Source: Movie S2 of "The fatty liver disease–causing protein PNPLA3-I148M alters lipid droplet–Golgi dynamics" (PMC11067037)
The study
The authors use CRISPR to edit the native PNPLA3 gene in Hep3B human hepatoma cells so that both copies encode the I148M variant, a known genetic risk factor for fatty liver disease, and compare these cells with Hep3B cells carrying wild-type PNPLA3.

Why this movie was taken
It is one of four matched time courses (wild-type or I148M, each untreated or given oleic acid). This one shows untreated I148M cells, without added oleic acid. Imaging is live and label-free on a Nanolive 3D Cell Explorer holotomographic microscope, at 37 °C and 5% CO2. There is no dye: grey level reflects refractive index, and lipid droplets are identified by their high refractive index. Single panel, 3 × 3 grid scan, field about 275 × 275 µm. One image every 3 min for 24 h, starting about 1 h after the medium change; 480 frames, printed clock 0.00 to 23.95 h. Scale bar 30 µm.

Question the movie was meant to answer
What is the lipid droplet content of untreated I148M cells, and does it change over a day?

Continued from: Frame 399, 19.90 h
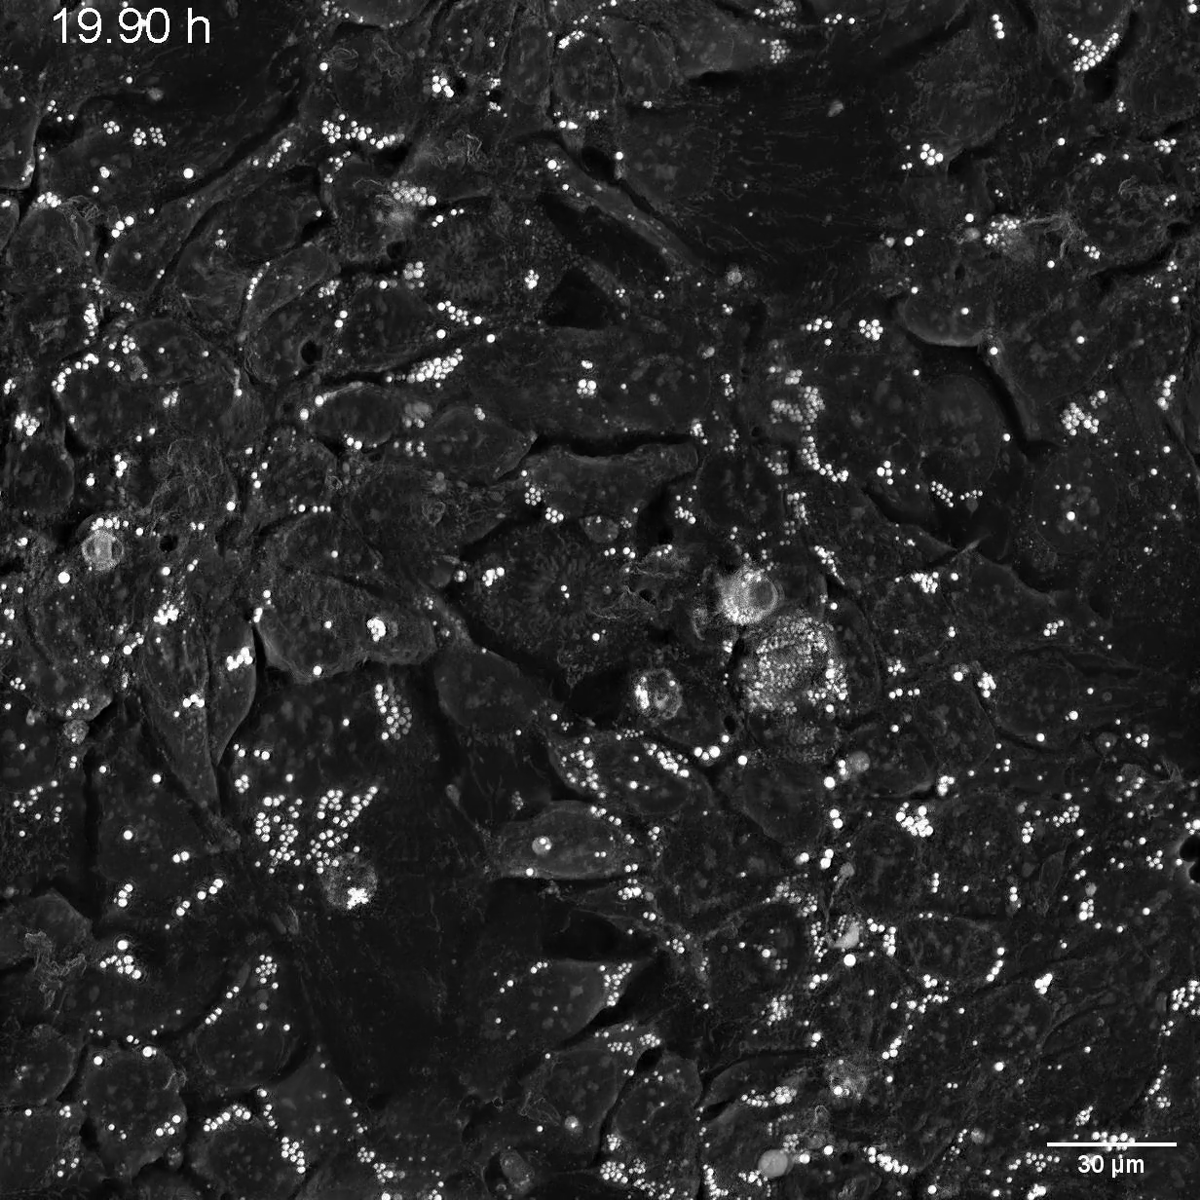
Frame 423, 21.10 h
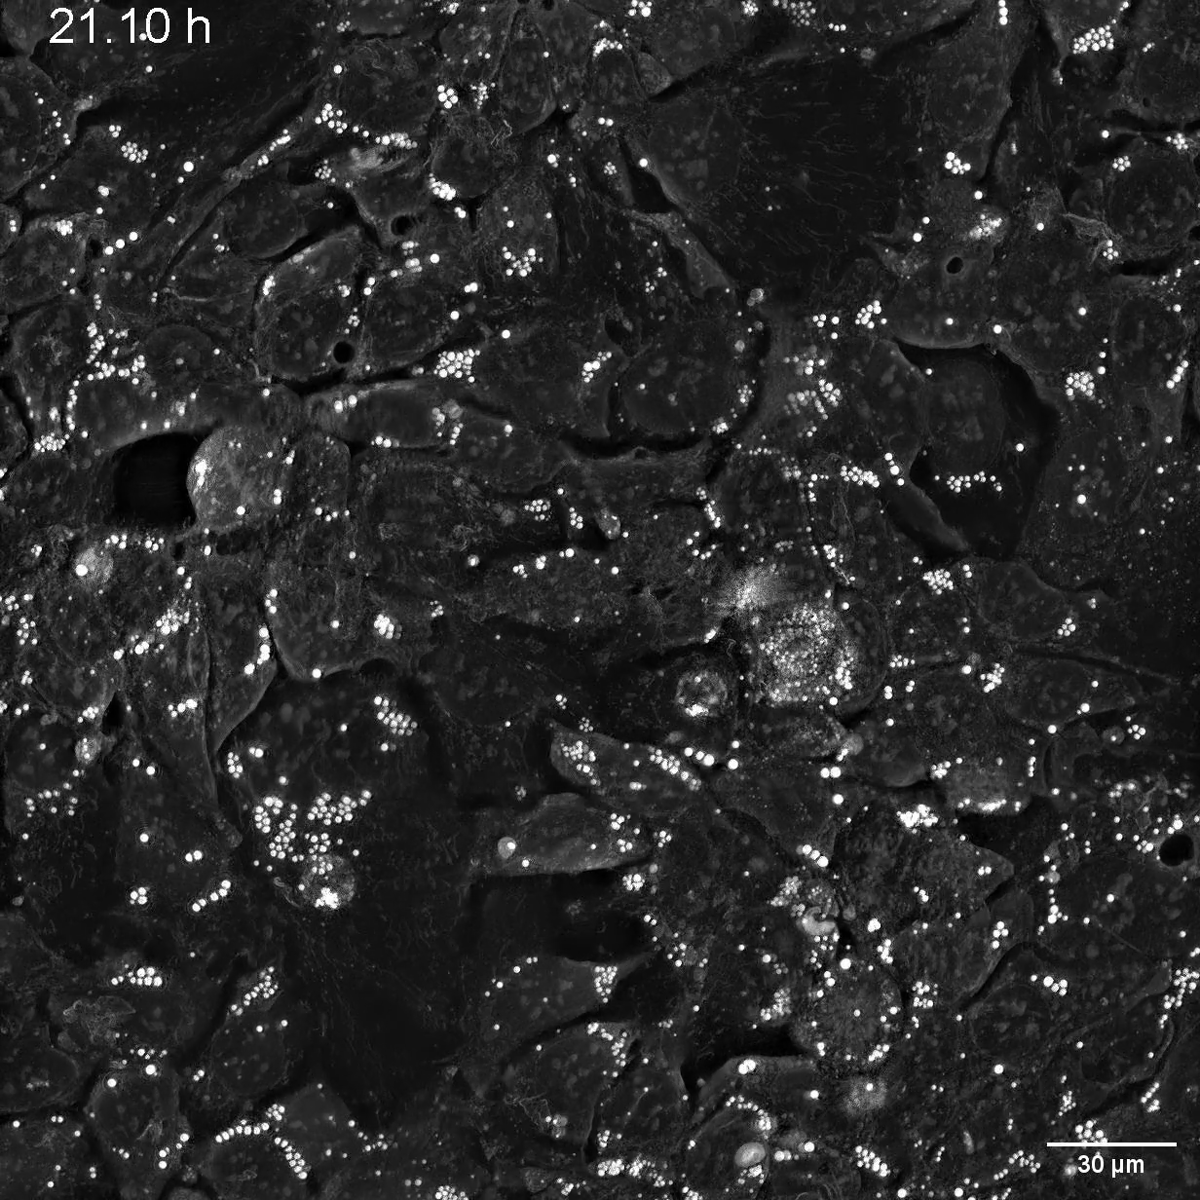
The I148M cells complete three more divisions and probably start others, while their fat is shared out, not visibly spent. The upper cell shows a faint central band, probably its metaphase plate, by 20.1 h. It is round by 20.35 h, furrowed by 20.5 h and two daughters by 20.7 h, both nearly flat by 20.9 h. Droplets line its cortex during cleavage and disperse as the daughters spread. A large cell beside the granular one follows: band by 20.1 h, contraction by 20.5 h, two lobes by 20.75 h, then rejoining the sheet.

The third, at the lower right, divides while it is still almost flat. Its plate is clear by about 20.3 h, two bands separate at 20.85 h, and the furrow splits it by 21.0 h without full rounding; most of the dense droplet cluster beside its plate stays with the neighbour. In all three, chromosomes align before or without full retraction.

At the left, a cell pulls away from its neighbours from 20.7 h and is thick and rounded by 21.1 h, uncleaved, probably in mitotic rounding; a cell below the lower-right pair is also thickening. The granular cell stays compact without dividing, and the collapsed cell beside it dims to a haze, consistent with death. The cleft around the right-hand large cell widens. Droplets stay separate, with no clear net change.

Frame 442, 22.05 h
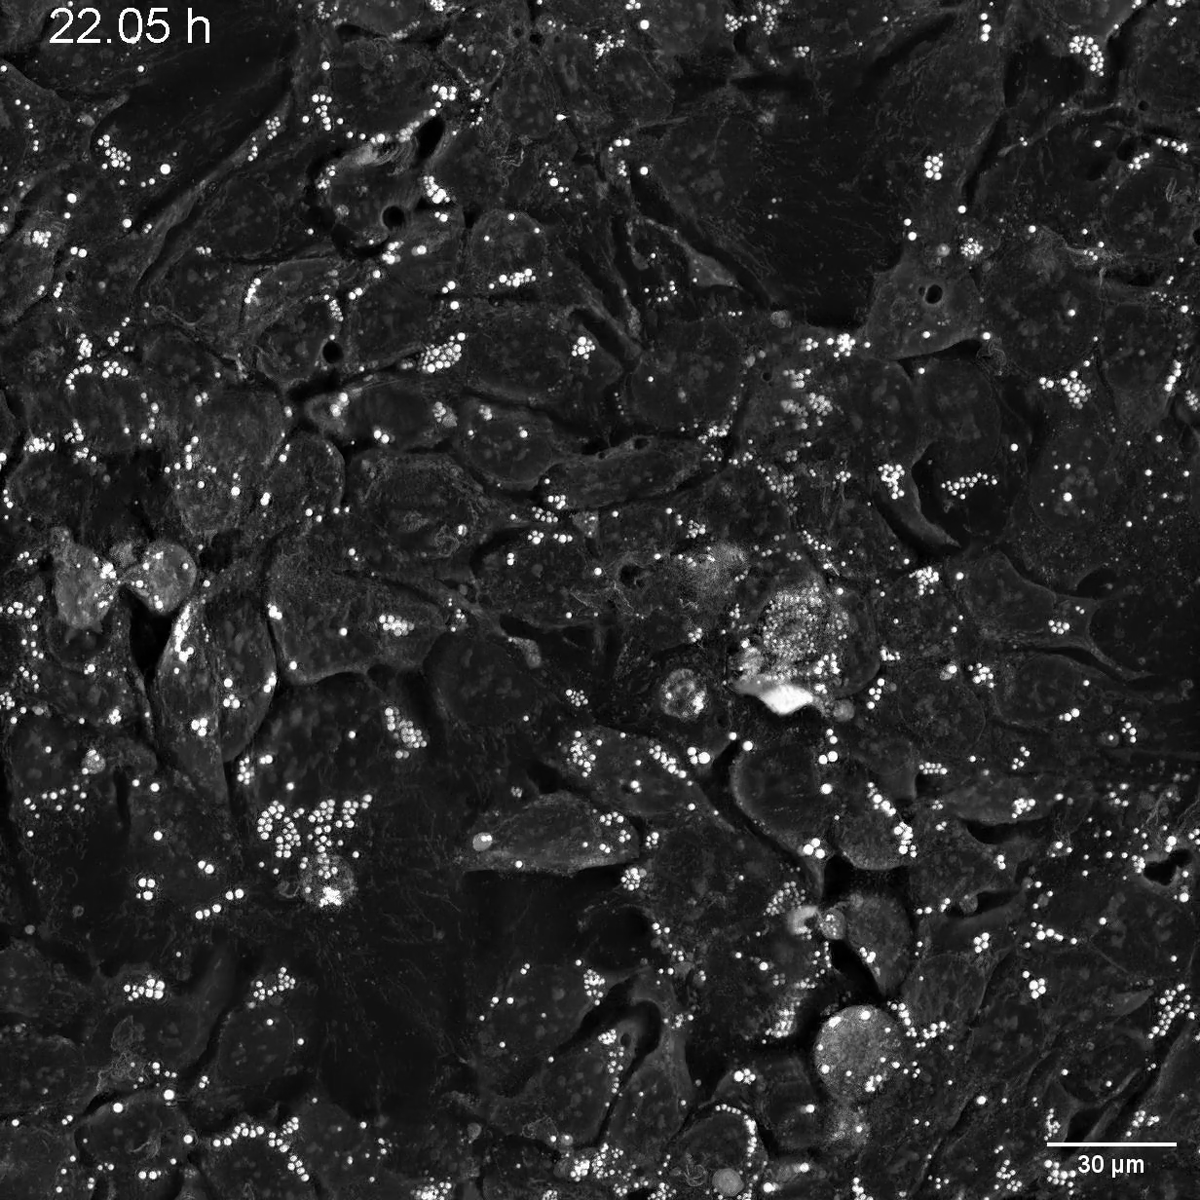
The I148M cells complete three divisions while another cell probably begins to die. The rounded left-hand cell stays whole until 21.4 h, is two-lobed by 21.6 h and re-spreads by 21.9 h, confirming mitosis. A cell just below it is round by 21.9 h and two lobes on a narrow neck by 22.05 h.

Near the lower right, a cell holds a faint band, probably its metaphase plate, from about 21.25 h. By 21.9 h two bands lie apart, as expected in anaphase, and by 22.05 h a cleft separates two daughters. Its droplet cluster sits at one pole throughout, so the upper daughter inherits most of it. Its neighbour is round by 21.4 h with cortical droplets but remains uncleaved, so mitosis is likely but unconfirmed.

Beneath the granular cell, a cell thickens by 21.6 h and condenses into a small angular body, resembling the earlier probable deaths; its brightness is concentrated mass, not lipid. Net fat shows no clear change.

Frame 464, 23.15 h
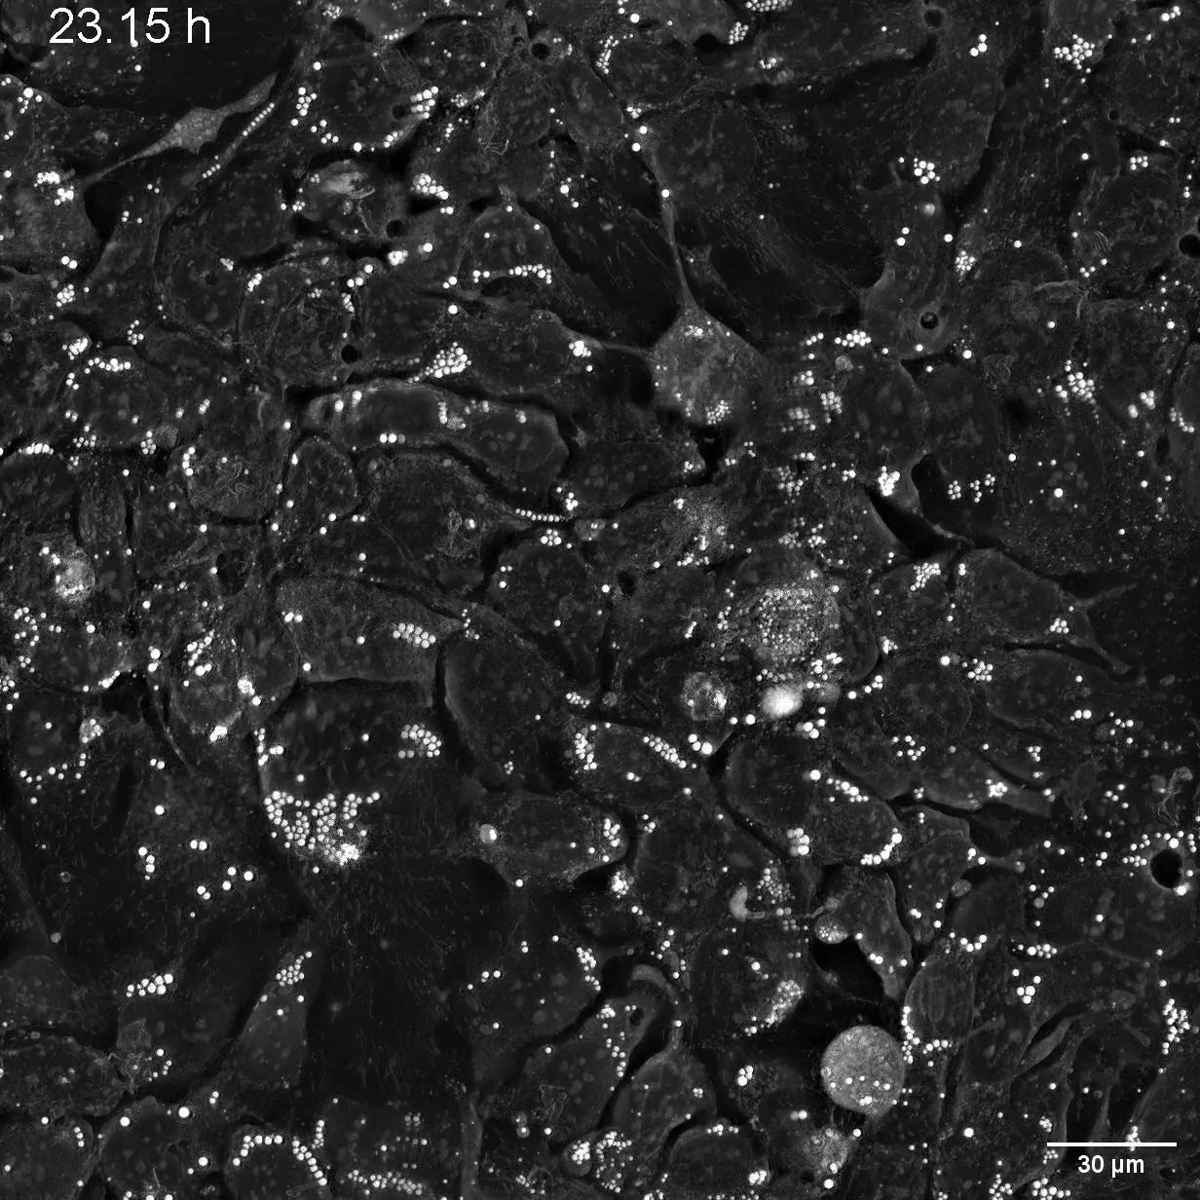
The I148M cells keep dividing beside dead neighbours that they do not visibly clear, and their fat is only repacked. The two bridged lobes at the left re-spread and have largely joined the sheet by about 22.6 h. The compact patch still there at 23.15 h is probably an older round body that sat beside them before they divided. The round cell at the lower right has still not cleaved nearly 2 h after rounding, much longer than other divisions here. It keeps a width of about 20 µm while its index rises until about 22.9 h. It may be delayed in mitosis, or condensing and detaching; a plain division now looks less certain.

Just above the centre, a flat cell draws in by 22.95 h and is a thick teardrop on a long retraction fibre by 23.15 h, probably early mitotic rounding. At upper left, another cell narrows to a spindle shape with thin tails, fate unclear, and beside it a left-edge cell begins to draw in.

The condensed body beneath the granular cell shrinks, rounds and dims, strengthening the reading of death, while the first condensed body nearby persists unchanged. The big daughter's droplets gather into a tighter cluster, with the rolling body against it, yet remain separate. Net fat shows no clear change.

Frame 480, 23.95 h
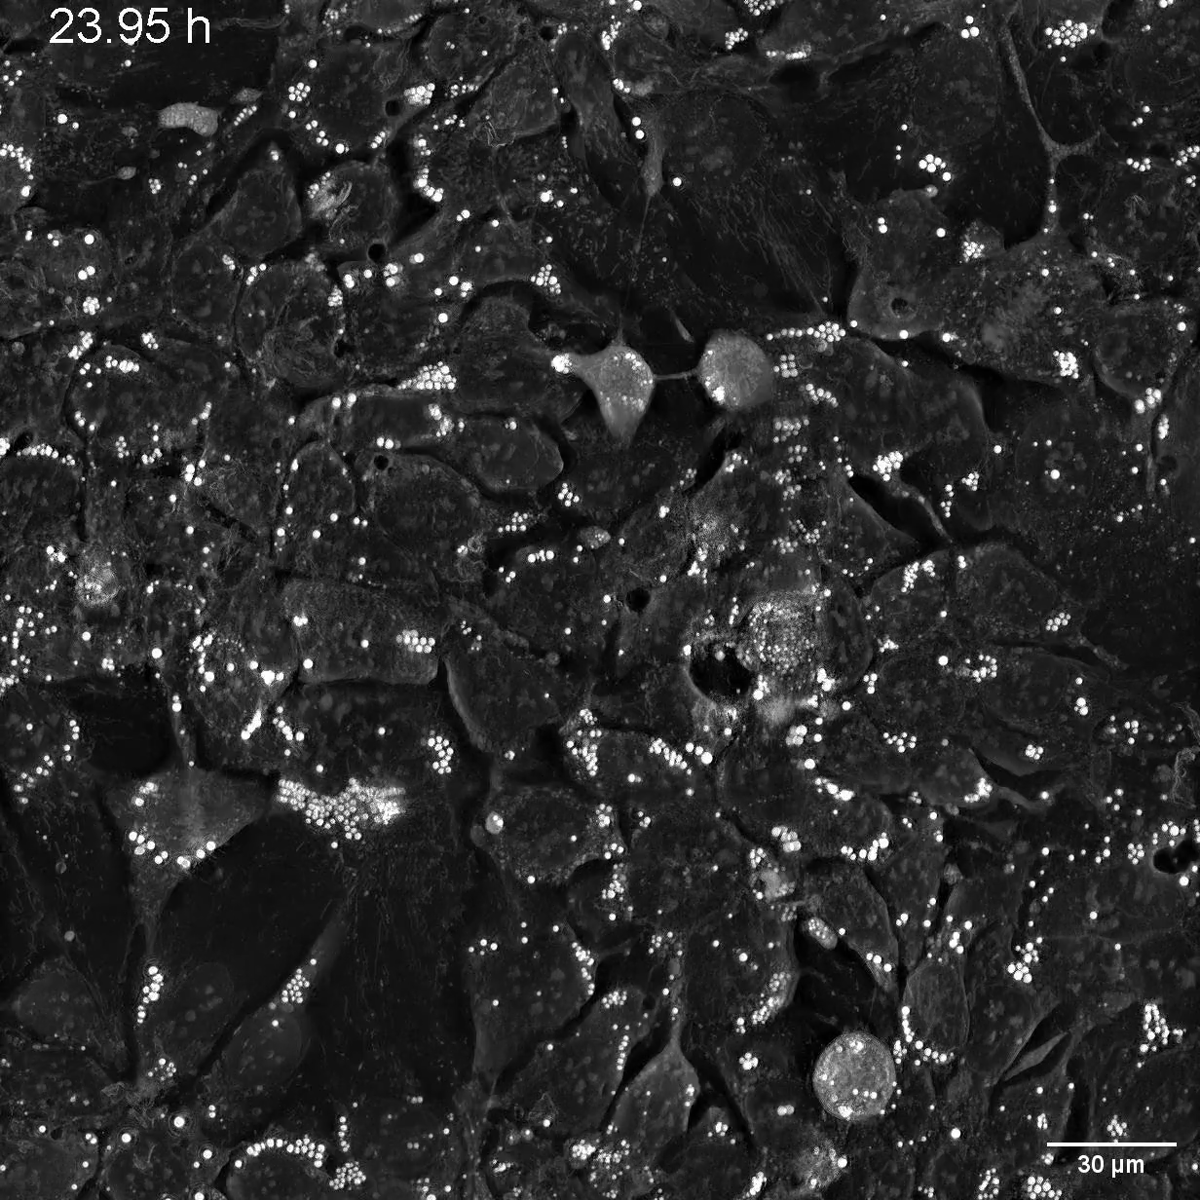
The I148M cells end the day still dividing, with their fat intact. The teardrop cell proves mitotic: it is round with a faint band, probably its metaphase plate, by 23.3 h, two-lobed by 23.75 h and two daughters on a thin bridge by 23.95 h. One daughter is already re-spreading. A left-edge cell also divides: it shows a band by 23.25 h, is two lobes by 23.5 h, and its inner daughter has flattened by 23.8 h with its droplets. A flat cell left of the big daughter's droplet cluster thickens between taut tethers, its droplets near the edge and a faint central band suggesting another metaphase.

The lower-right round cell remains uncleaved after about 2.6 h, making mitotic delay or detachment likelier than normal division. The upper-left spindle cell collapses into a small, bent body while its tails bead and break, probably dying. A watery cavity opens beside the granular cell by 23.7 h, probably as dead remains loosen.

The big cluster is reshaped, without visible fusion. Across 24 h the field's droplet-covered area has grown by about 30%, mostly before 18 h, while the cells have come to cover a similarly larger share of the field. Stores per covered area therefore look maintained, so synthesis or uptake has probably kept pace with growth.

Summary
Hepatoma cells package triglyceride made at the ER into droplets and draw it down by lipolysis and lipophagy. The I148M cells start at 0.00 h with substantial stores: separate droplets, mostly about 1–2 µm, clustered or strung along probable nuclear borders. Over the day they carry, disperse and regroup this fat without visible fusion and with at most a slight rise in droplet size.

The sheet around the fat is far more dynamic. I could recognise about 20 completed divisions, roughly five before 12 h and fifteen after. Cells align their chromosomes, usually round up and push droplets toward the cortex, cleave, then flatten as adhesions re-form. Two large cells divide at about 10 and 14.1 h, the first probably binucleate. One of two paired watery compartments collapses at about 5.35 h and the other mostly empties by 7.35 h. Several cells condense, probably dying, at about 14–16, 19.4–21, 21.6–23 and 23.4 h, and the remains of the first persist for hours. At 23.95 h the sheet is more crowded, still dividing and still fat-laden.

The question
The movie answers most of it. Untreated I148M cells contain plentiful droplets without added oleic acid. The field area covered by droplets rises from about 3.1% at 0.00 h to 4.0–4.1% by 18 h and then levels off, and the droplet count rises by about a quarter. The cell-covered share of the field grows similarly (about 63 to 80%), so droplet area per covered area stays near 5%. Content is broadly maintained while the population grows, which implies ongoing synthesis or uptake; it does not exclude turnover.

Measured the same way, the untreated wild-type movie starts lower (about 2.4%), rises slightly and ends at about 2.1–2.2%, falling from about 4.0 to 2.7% of covered area. The oleic acid-treated I148M movie rises from about 3 to 12%, so the measure does detect real loading. This fits the variant favouring retention, but it is one field per condition, projected area is not volume, and crowding, compact bodies and brightness affect it. Segmented droplet volume per cell in replicate fields is needed. In other work I148M sequesters ABHD5 away from ATGL and resists degradation [PMC11849118]; nothing here reports that mechanism.

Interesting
1. Daughters can inherit fat unequally. The divisions at about 14.1 and 22 h leave most visible droplets in one daughter, so division could create cell-to-cell variation without different synthesis. I am fairly confident for these cases, less so of the frequency, because a neighbour's droplets can overlie a daughter, as after the first division. Segment droplets in both daughters in 3D, in both genotypes, and follow how long the difference lasts.

2. Cells here often align chromosomes while still spread. The first cell to divide held a probable plate from about 1.3 h, before retracting, and one at the lower right went from plate (20.3 h) to cleavage (21.0 h) almost flat. The large, probably binucleate cell took longest, about 1.4 h from plate to separation. Strong adhesion could delay rounding, and extra chromosomes could slow alignment. Confidence is moderate, since DNA is unlabelled. Image H2B with a focal-adhesion marker, and measure ploidy.

3. Probable deaths recur beside one persistently granular cell, and the first body stays there, about 8 µm across, from 16.5 to beyond 23 h, so neighbours seem slow to remove remains. The granular cell may harm its neighbours, be remains itself, or simply sit where cells are crowded. Confidence is low: there are few events and one field. Use annexin V, a caspase reporter and a membrane-impermeant dye, then test for clustering across many fields.

